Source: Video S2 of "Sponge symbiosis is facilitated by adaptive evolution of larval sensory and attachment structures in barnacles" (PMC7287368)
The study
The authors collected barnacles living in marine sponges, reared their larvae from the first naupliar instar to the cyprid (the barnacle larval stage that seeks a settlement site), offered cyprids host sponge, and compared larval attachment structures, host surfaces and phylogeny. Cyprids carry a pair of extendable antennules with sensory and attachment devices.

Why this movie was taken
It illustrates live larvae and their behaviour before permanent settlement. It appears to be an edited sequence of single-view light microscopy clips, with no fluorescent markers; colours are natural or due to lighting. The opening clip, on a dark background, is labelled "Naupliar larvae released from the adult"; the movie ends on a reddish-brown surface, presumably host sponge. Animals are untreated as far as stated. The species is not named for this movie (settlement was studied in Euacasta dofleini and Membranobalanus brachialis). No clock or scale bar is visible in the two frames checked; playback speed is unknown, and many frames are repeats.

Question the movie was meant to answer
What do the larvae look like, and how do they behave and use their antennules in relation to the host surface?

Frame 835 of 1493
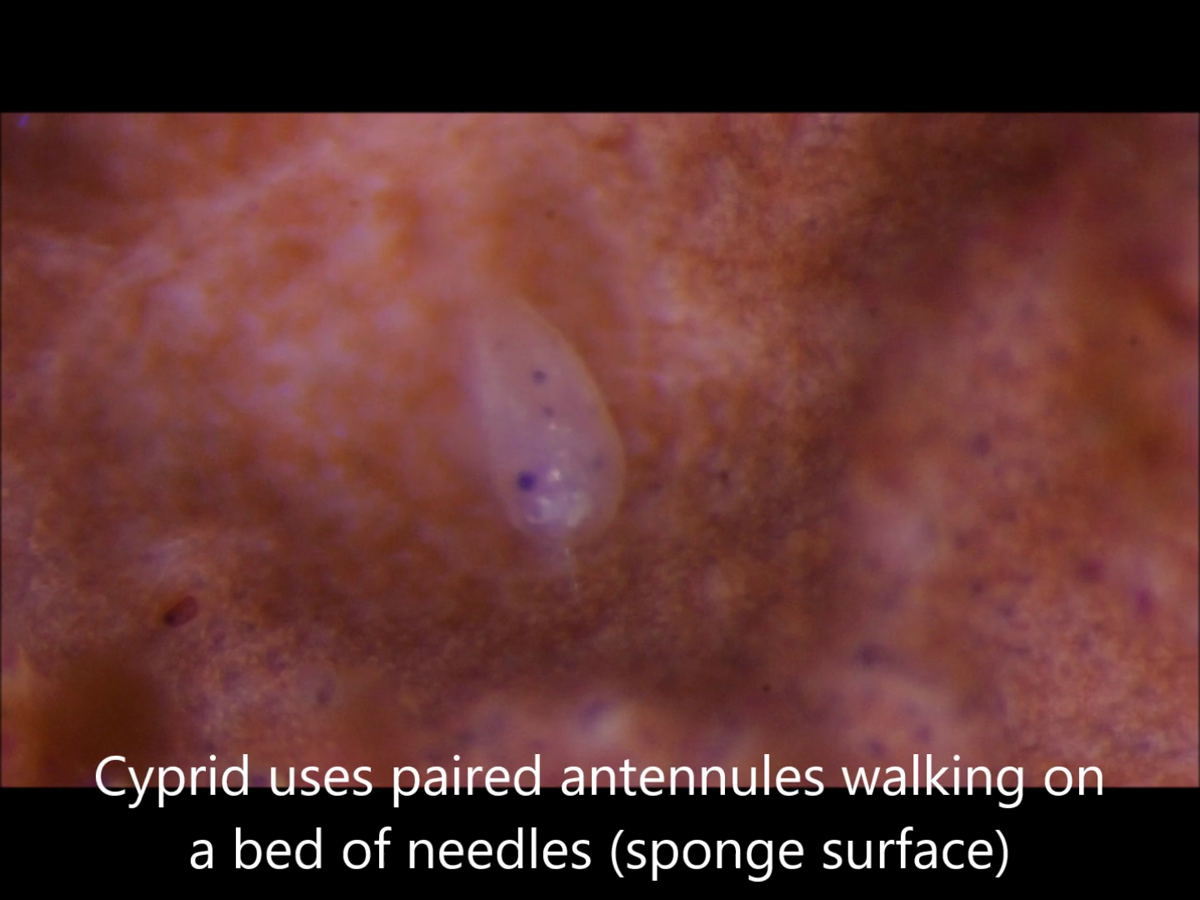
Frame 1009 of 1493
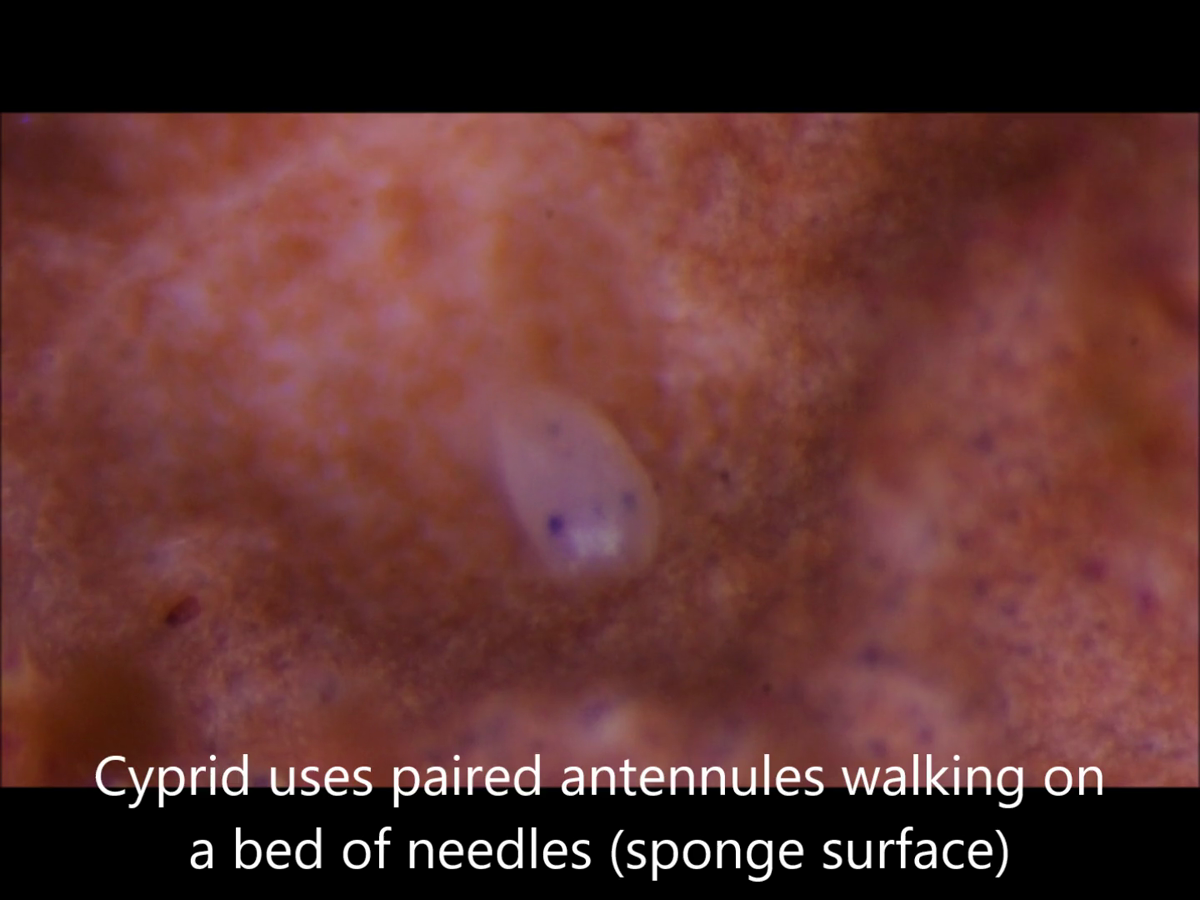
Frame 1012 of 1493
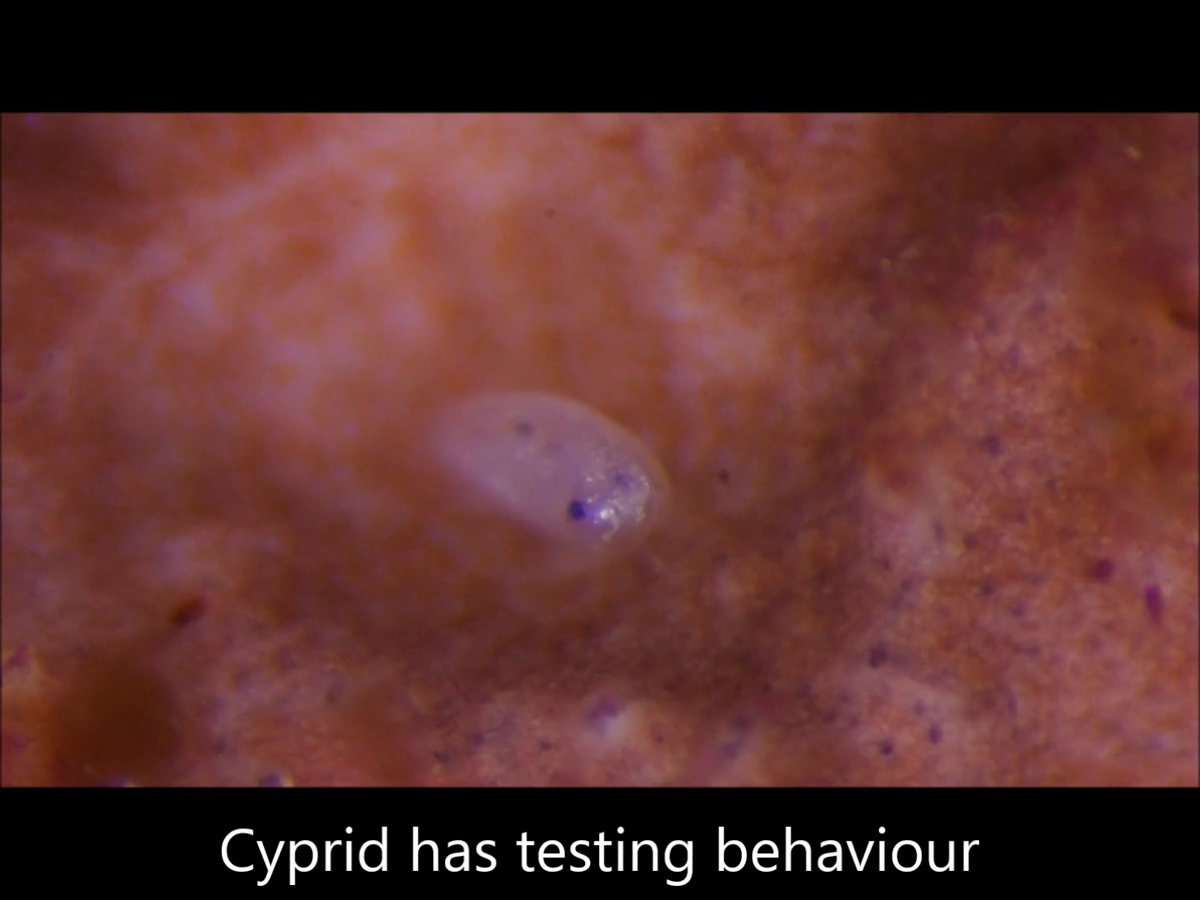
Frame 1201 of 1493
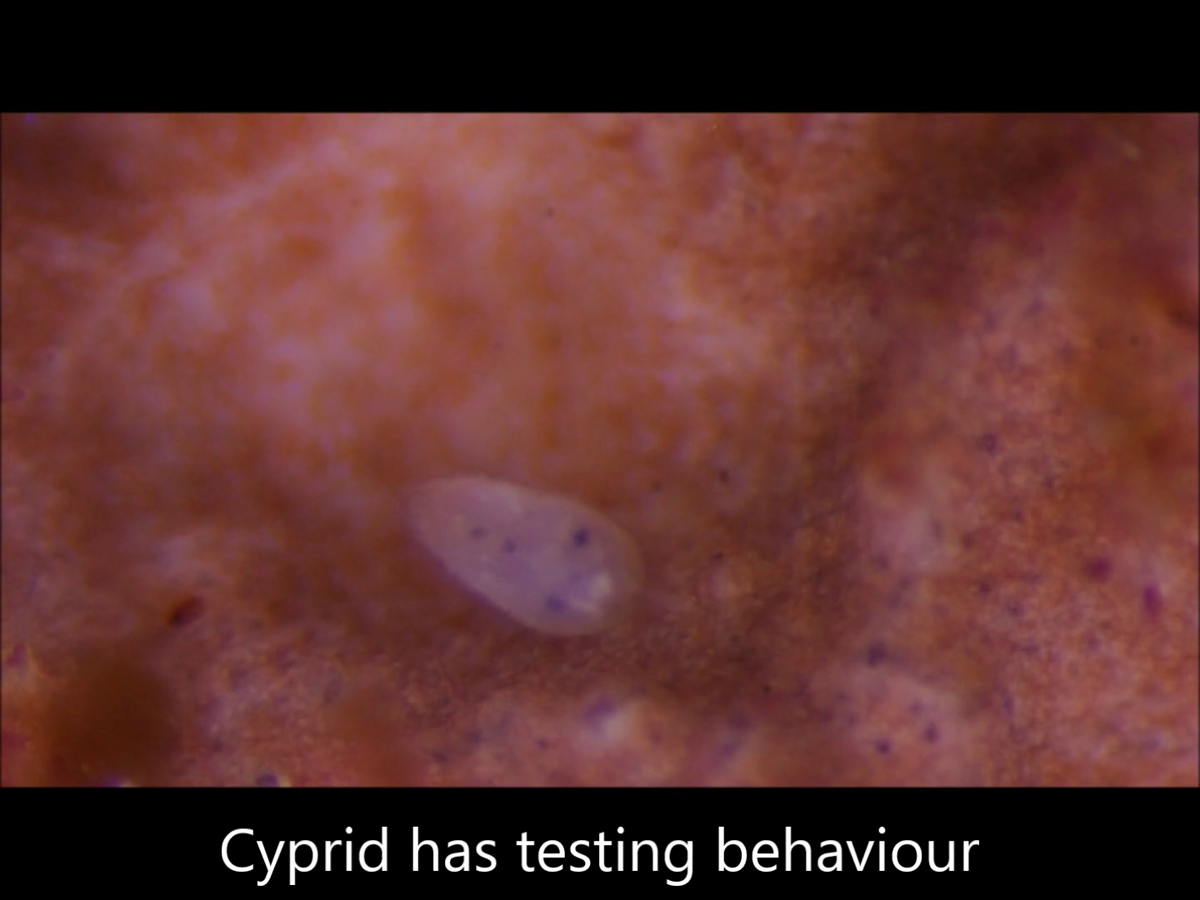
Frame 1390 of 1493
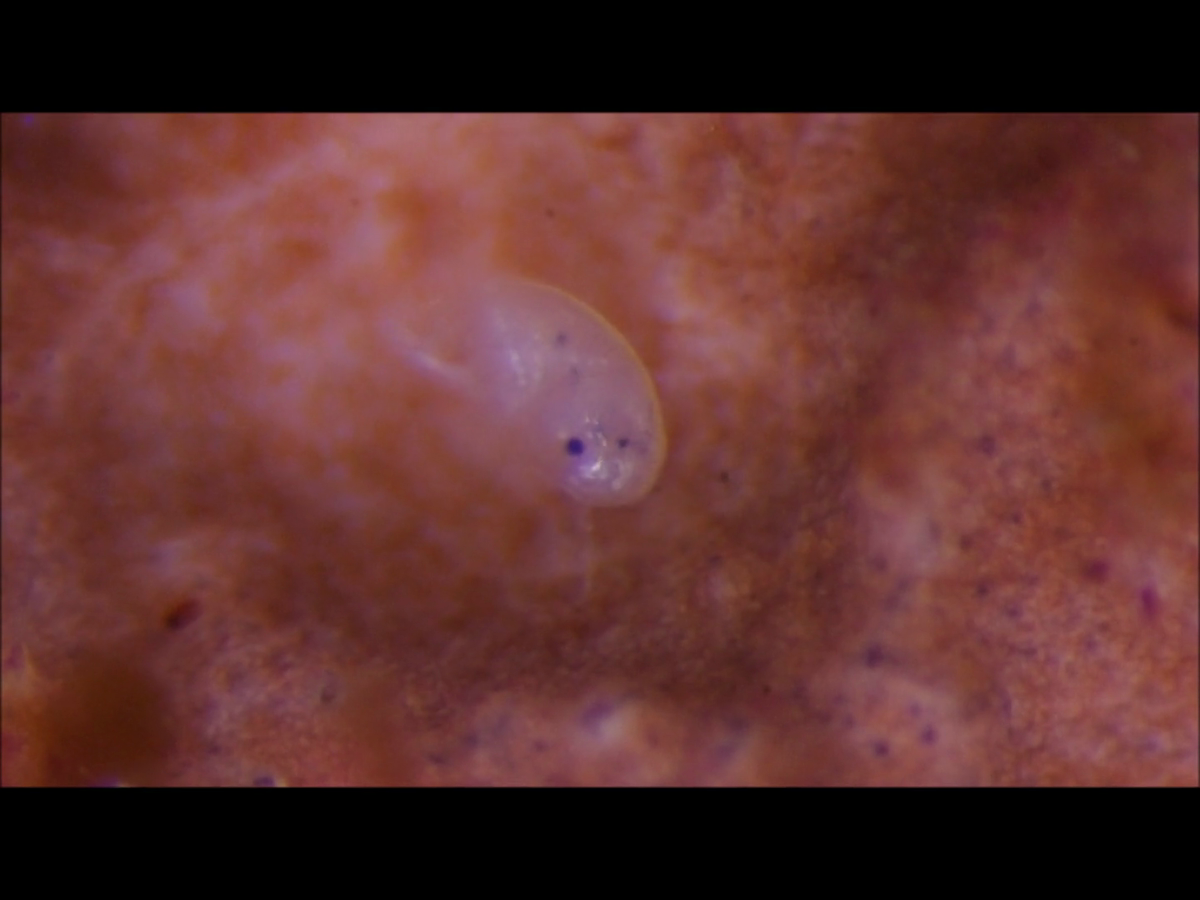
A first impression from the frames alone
Translucent triangular veil spans the gap between cyprid and sponge where the antennule is planted. Seen: the anchored antennule is not just a thin rod. A faint pale wedge lies beside it, narrow at the front of the larva and broader toward the sponge, with a fairly definite lower edge. It appears in the walking clip and again after the lift. The notes mention only a paler process that might be the second antennule. Inference: the two antennules may be splayed as a V, one of them blurred. More interestingly, the pull of the antennule may tent the sponge's soft surface layer, or draw out a film of mucus or temporary adhesive. Either would show that the hold loads a compliant host surface, unlike a grip on rock. A reflection, shadow or out-of-focus limb could look the same.

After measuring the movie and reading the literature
Barnacle larva's "veil" is probably background sponge
In the one larva filmed, a pale triangle between it and its host sponge looks like a stretched film, but its base and lower edge stay fixed to the sponge and remain when the larva turns and its leg-like antennule is no longer visible there, so it is most likely a pale patch of sponge seen behind the antennule.

A cyprid is anchored on sponge by an antennule, and the first reader saw a pale triangular veil beside it. They suggested two splayed antennules, a tented sponge surface, or a film of mucus or glue.

The main limit comes first: the larva never leaves the spot, so only the base of the wedge could be tested with no antennule in view. This is one larva at one place.

The pale wedge is in the pixels. It was said to vanish while the larva reaches; its base does not. With frames aligned to the sponge, base contrast is 11.4 while walking (55 frames), 9.9 at 1012-1039 (10 of 10 frames positive), and 9.9 and 10.0 in the two later parts where the veil is again visible (19 frames each). The lower edge is a step in the sponge that continues left of the wedge in 103 of 103 frames, though more weakly there.

Movement mostly agrees. The eye swings 66 px during walking while the left side of the base stays put at the best-tracked height; the antennule line sways with the larva. In the last clip the wedge's texture stays within 1 px of the sponge in 8 of 8 frames while the body slides 8 px. At x=564-572 a point is equally bright whichever side the antennule lies. A film dragged by the antennule should have moved or dimmed.

Several results go the other way. The right margin (x=576-578) is about 2 grey levels brighter when the antennule lies beyond it, so the antennule's own width or something attached to it may contribute there. The neck is not fixed to the sponge, and wedge texture in the walking clip is less stable than adjacent sponge. The antennule is not visible at 1012-1039, but it is sometimes just as faint later when planted, so release is unproven. A stable, held fold therefore keeps a small probability.

My reading (inference, about 72%) is a pale strip of sponge behind the antennule, completed at the top by the antennule base and the blurred larva. The mechanisms of tenting and adhesive were not tested by any stain, bead or side view.

In Video S4 antennules are narrow ridges in 4 of 4 frames profiled; S3 and S1 are uninformative. No veil was found in the source paper's five figures, supplementary figures S3 and S4, methods, or the passages read. Cyprid adhesive stretching at peeling and pivoting on an antennule in coral are already known, so nothing new is left. I score it low.

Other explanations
1. Splayed or broad translucent antennules making most of the wedge (about 15%; likelier as a contributor to neck and right margin). For: right margin data at x=576-578; reaching antennules show paired bright points; SEM shows a stout second segment. Against: no second jointed rod on the left; the base persists with no antennule visible.
2. Sponge surface tented by the pull (about 6%). For: stronger edge inside the wedge; sponge-like texture on the wedge when focus shifts near 1440; an antennule hidden but still planted at 1012-1039 is not excluded. Against: the base does not follow a 66 px swing of the larva.
3. Mucus or temporary adhesive (about 3%). Against: cyprid footprints are about 15 nm thick and stretching was seen only during disc peeling; brightness does not travel with the antennule at x=564-572. A static deposit made before filming is not excluded.
4. Reflection, focused light or shadow (about 4%). Against: static as the body moves; shadow has the wrong sign, although it could darken the flanking patches and sharpen the wedge. Lighting was not varied.

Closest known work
Nearest opened: PMC3708932 (passages), cyprid disc peeling with viscoelastic material stretching between disc and surface and left as a footprint. Same: a possible adhesive strand under an antennule. Differs: brief, at peeling, and not on a living host; here the pale area is wide, lasting and fixed to the sponge. Nothing is left as new.
PMC10267106 (passages): coral barnacle cyprids push antennules into coral tissue, swing like an inverted pendulum about a planted one, and in one species provoke host mucus. Same: pivoting on an antennule on a living host. Differs: coral, penetration; no tented veil in the passages read.
PMC9254672 (passages): fire-coral barnacle cyprids walk and probe on host epidermis; no veil in the passages read.
PMC7287368: source paper.
PMC9473484 (search hit only, not opened): sponges move mucus on their surface.

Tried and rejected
Frame drift: the field shifts about 8 px at the cut near 1010, so all tests were repeated after registration to the sponge. Halo from the larva at 1012-1039: the left control is unchanged and the right nearly so, but the columns right of x=575 are variable there (sd 3.6-4.2) and were not used. Repeated frames: none dropped at a 0.3 grey-level threshold in the frames tested. Larva-free background from low percentiles: failed, the larva covers the upper wedge. Frames 775-834: zooming title shot, no use. Release of the antennule at 1012-1039: could not be shown, since ridge values overlap those of a planted, defocused antennule.

